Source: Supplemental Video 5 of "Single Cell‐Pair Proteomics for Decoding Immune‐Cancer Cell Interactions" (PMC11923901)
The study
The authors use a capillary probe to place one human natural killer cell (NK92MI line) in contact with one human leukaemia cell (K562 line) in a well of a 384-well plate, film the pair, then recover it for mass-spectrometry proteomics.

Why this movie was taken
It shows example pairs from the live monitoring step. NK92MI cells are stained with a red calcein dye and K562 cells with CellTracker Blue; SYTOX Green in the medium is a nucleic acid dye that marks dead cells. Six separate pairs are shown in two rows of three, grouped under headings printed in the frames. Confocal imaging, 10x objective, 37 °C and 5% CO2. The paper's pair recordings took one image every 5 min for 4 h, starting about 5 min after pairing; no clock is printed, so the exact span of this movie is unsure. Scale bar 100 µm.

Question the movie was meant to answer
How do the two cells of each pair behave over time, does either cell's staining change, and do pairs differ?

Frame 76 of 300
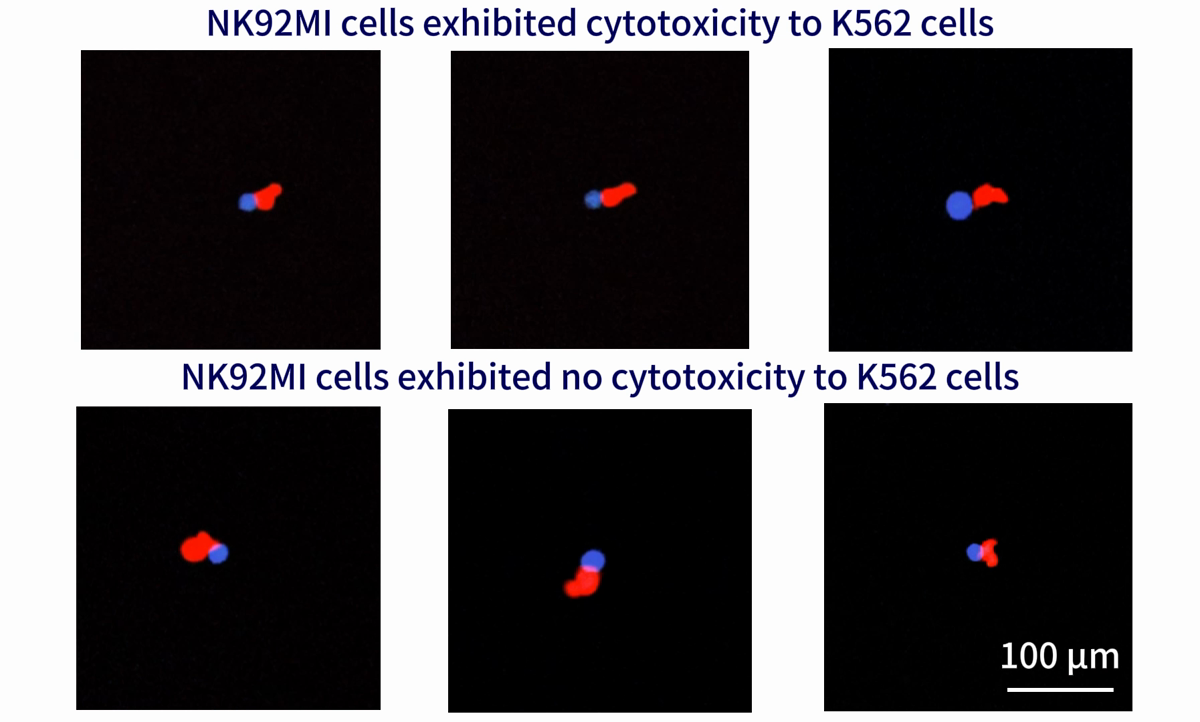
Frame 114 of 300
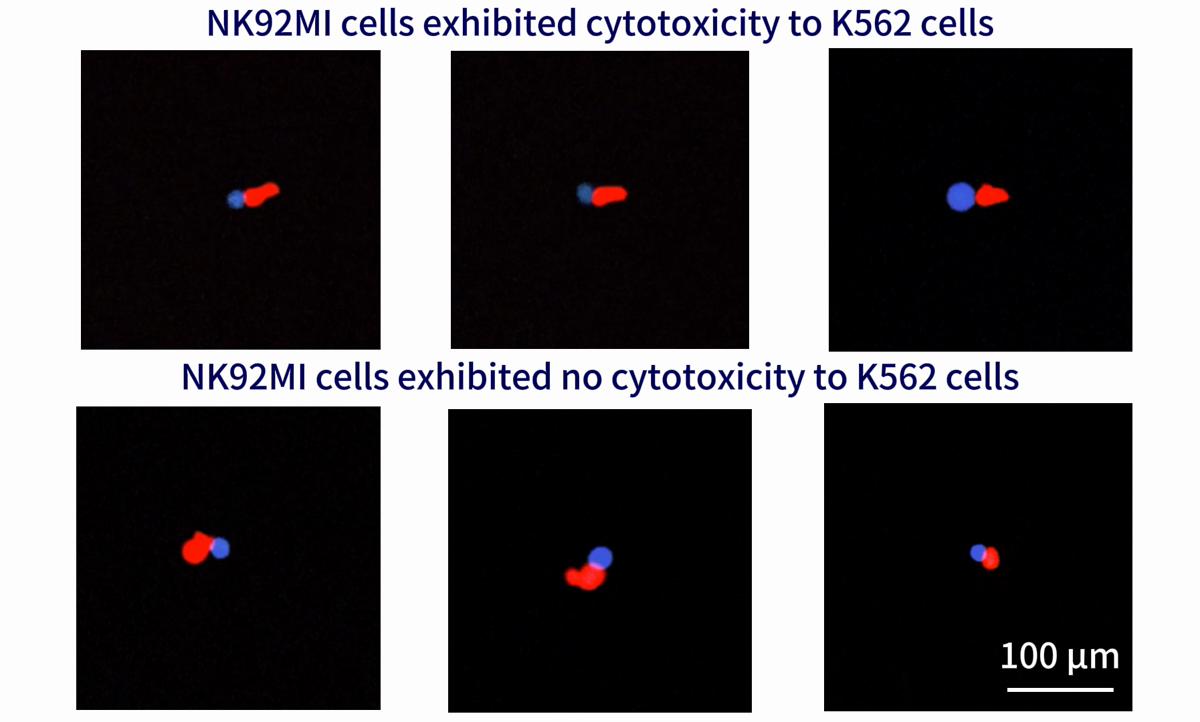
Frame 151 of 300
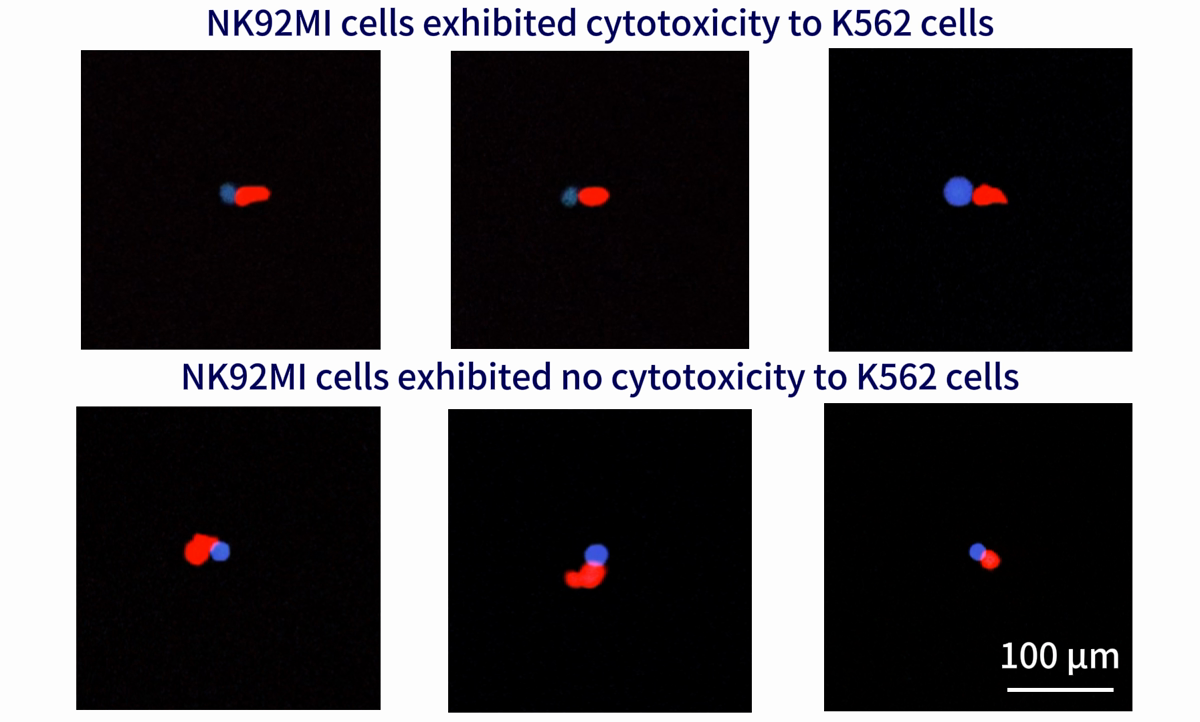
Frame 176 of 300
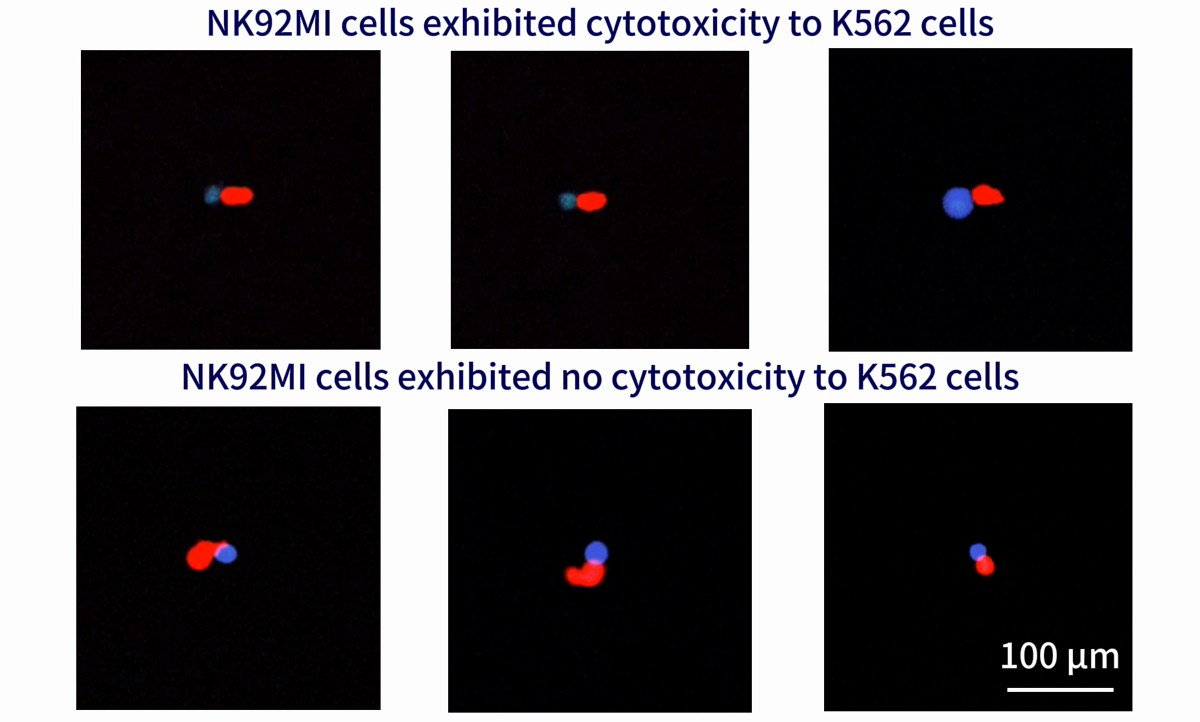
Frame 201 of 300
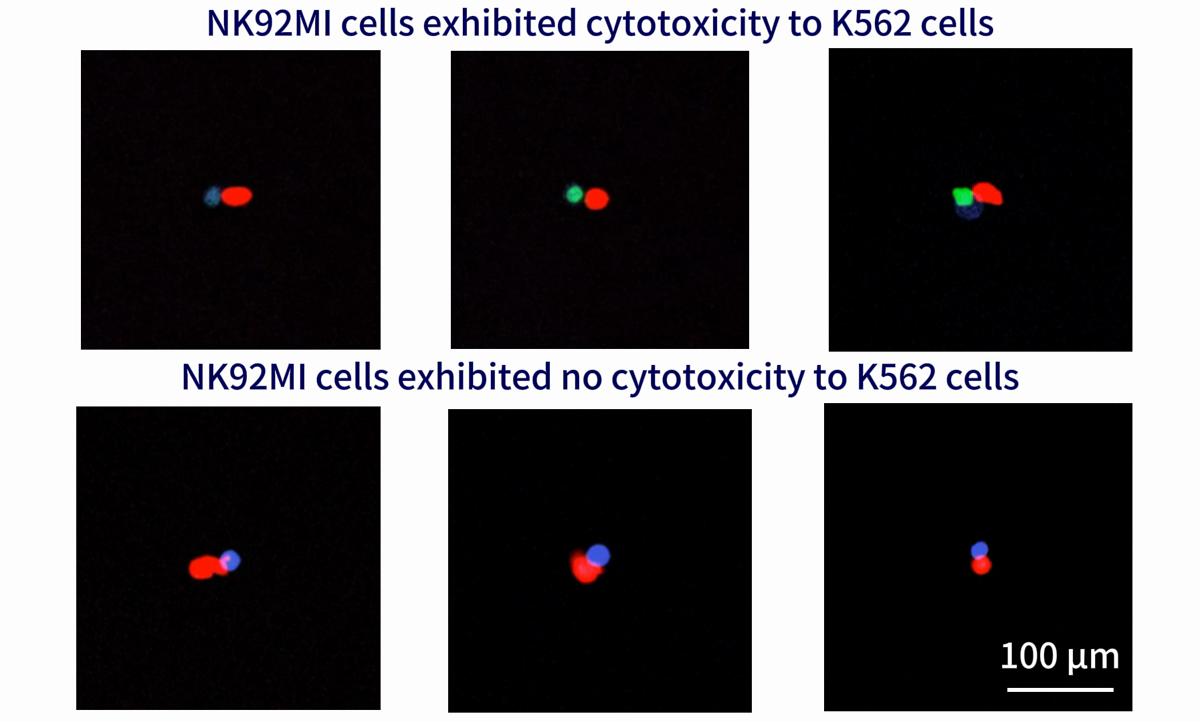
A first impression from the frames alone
Same cell lines, two courses of target death: gradual fading versus abrupt rupture. The second target fades over many images and gains SYTOX stepwise. The third stays bright, then loses most CellTracker and gains a bright SYTOX body between two successive images (seen). Slow and fast kills are known in other NK-target pairs. Here the difference arises in isolated pairs, so neighbours and serial attackers cannot explain it. Granzyme-led death with late leakage versus heavy perforin lysis is a guess; target size or cell cycle stage could also set the course.

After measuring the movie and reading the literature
One cancer cell fades, another bursts abruptly
Under attack by a single natural killer cell, one leukaemia cell lost its dye over many images while another, larger one lost most of its dye between two displayed images, a slow/fast contrast already described in 2010; here it rests on one cell per course, because two of the three "killed" panels show the same recording at different playback speeds.

What fails or cannot be tested comes first. The two-class claim was tested in the bulk movie and came out against: 19 tracked greening events form a spread from a few to 46 image states without an evident gap, and one cell combines slow greening with quick blue loss. This is weak evidence, since the cells are small, clipped and crowded and at least one fast track was an identity swap. Time calibration, unclipped dye levels and any molecular mechanism cannot be had from these files.

The movie holds two killed cells, not three. Cytotoxic panels one and two are the same recording at different speeds: 14 of 14 tested states superpose at one fixed offset with r 0.992-0.995, and target texture matches in 4 of 4.

Within those two cells both courses are seen, one of each. In the slow target core blue falls from 211 to 94 over twelve displayed images, not quite monotonically, while SYTOX excess creeps from 11 to 69 and then jumps to 148. It does not enlarge. In the abrupt target blue stays at the display limit, then integrated blue drops from 148 to 44 in one displayed step, with a compact green body beside a dim blue ghost, and to 6 one image later. Surviving targets do not dim, so bleaching does not explain the fade.

The abrupt target was larger from the start and enlarged before it failed: its fitted free edge grew from 26.8 to 30.0 px. That would fit swelling before lysis, but one of two surviving targets measured also enlarged, from 21 to 22-24 px, so enlargement is not specific. Clipping, rising interior variation and a slight green drift leave room for hidden earlier leakage. Panels run on different grids and hold images, so the step may span more than one acquisition interval.

The paper reports dye leakage with SYTOX gain, and Fig. 3c shows a similar half-green, half-blue stage; Figs 2, 3, S5 and S6 do not separate slow from abrupt deaths. The contrast is published: PMC2980494 described partial-then-slow versus near-instant calcein loss, the latter with "rapid swelling and bursting", about 30% of 117 kills. PMC8385055 already paired single NK cells with K562 in droplets and reported fast and slow killers by time of death.

So this is a sound sighting of a known contrast, one cell per course, with cause untested. The point most useful to a user of this movie is that panels one and two are one recording.

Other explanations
1. One continuum of leak rates rather than two modes (about 50%; compatible with the description). For: 20-80% greening spans of 1,2,3,4,6,7,10,11,16,16,18,21,21,21,22,25,37,39,46 states in 19 bulk tracks; track 19 greens slowly then loses blue quickly. Against: small, clipped, crowded cells; 1-state track 118 is an identity swap; it measures greening, not dye loss.
2. Target size, cycle stage or dye load sets the course (about 35% as a contributor). For: the abrupt target was larger from the start. Against: one cell per course.
3. Display clipping hides slow loss in the bright target (about 30% as a contributor). For: p95 pinned near 220, rising interior SD. Against: cannot make the 148-44-6 collapse or the green body.
4. Unequal or skipped sampling makes the step look abrupt (about 15-20% as the whole cause; cannot be excluded). For: no clock, held images, different grids. Against: about 8 partly faded images in the slow target before its SYTOX jump versus one in the abrupt one.
5. Bleaching or focus drift (<5%). Against: surviving targets do not dim and SYTOX rises; Fig. 2a shows a lone K562 still blue at 8 h.
6. Granzyme-led versus perforin-heavy killing: cannot tell, no reporter.

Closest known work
Nearest: PMC2980494 (opened, passages read): NK kills in microwells imaged every 1.5 min show "two distinct patterns" of calcein loss; fast = uninterrupted drop over 75%, slow = partial drop then slower leakage; abrupt cells show "rapid swelling and bursting"; fast about 30% of 117 kills. Same: both courses. Differs: primary NK and 293T cells, calcein, and wells not restricted to one pair in the passages read. Left as new: only that each course is seen once in an isolated NK92MI-K562 pair.
PMC8385055 (opened, passages): single NK with K562 in droplets, nearly the same dyes; fast and slow killers by time of death at hourly imaging, not by leak rate. One-to-one isolation is therefore not new either.
PMC5216932 (opened, passages): slow FasL versus switch-like granule killing; adherent U-2 OS targets.
PMC6092488 (opened, passages): granzyme/caspase reporters with NK92-line cells; no leak classes in passages read.
PMC4820656 (opened, passages): single NK with K562 in wells, deaths counted at 6 and 12 h.

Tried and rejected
Comparing frames or minutes between panels: rejected, the same recording plays at two speeds. Bulk test for two classes: a spread, weak evidence because of clipping, crowding and a tracking swap. Reading bulk states as minutes: rejected (194 states in a movie titled 8 h does not fit 5-min images). Swelling as a specific mark of the abrupt course: weakened, since surviving target n2 also enlarges. NK areas in a check: discarded, they include panel edge; replaced by a check. Matching panel 3 to Fig. 3c: similar stage, identity not established.

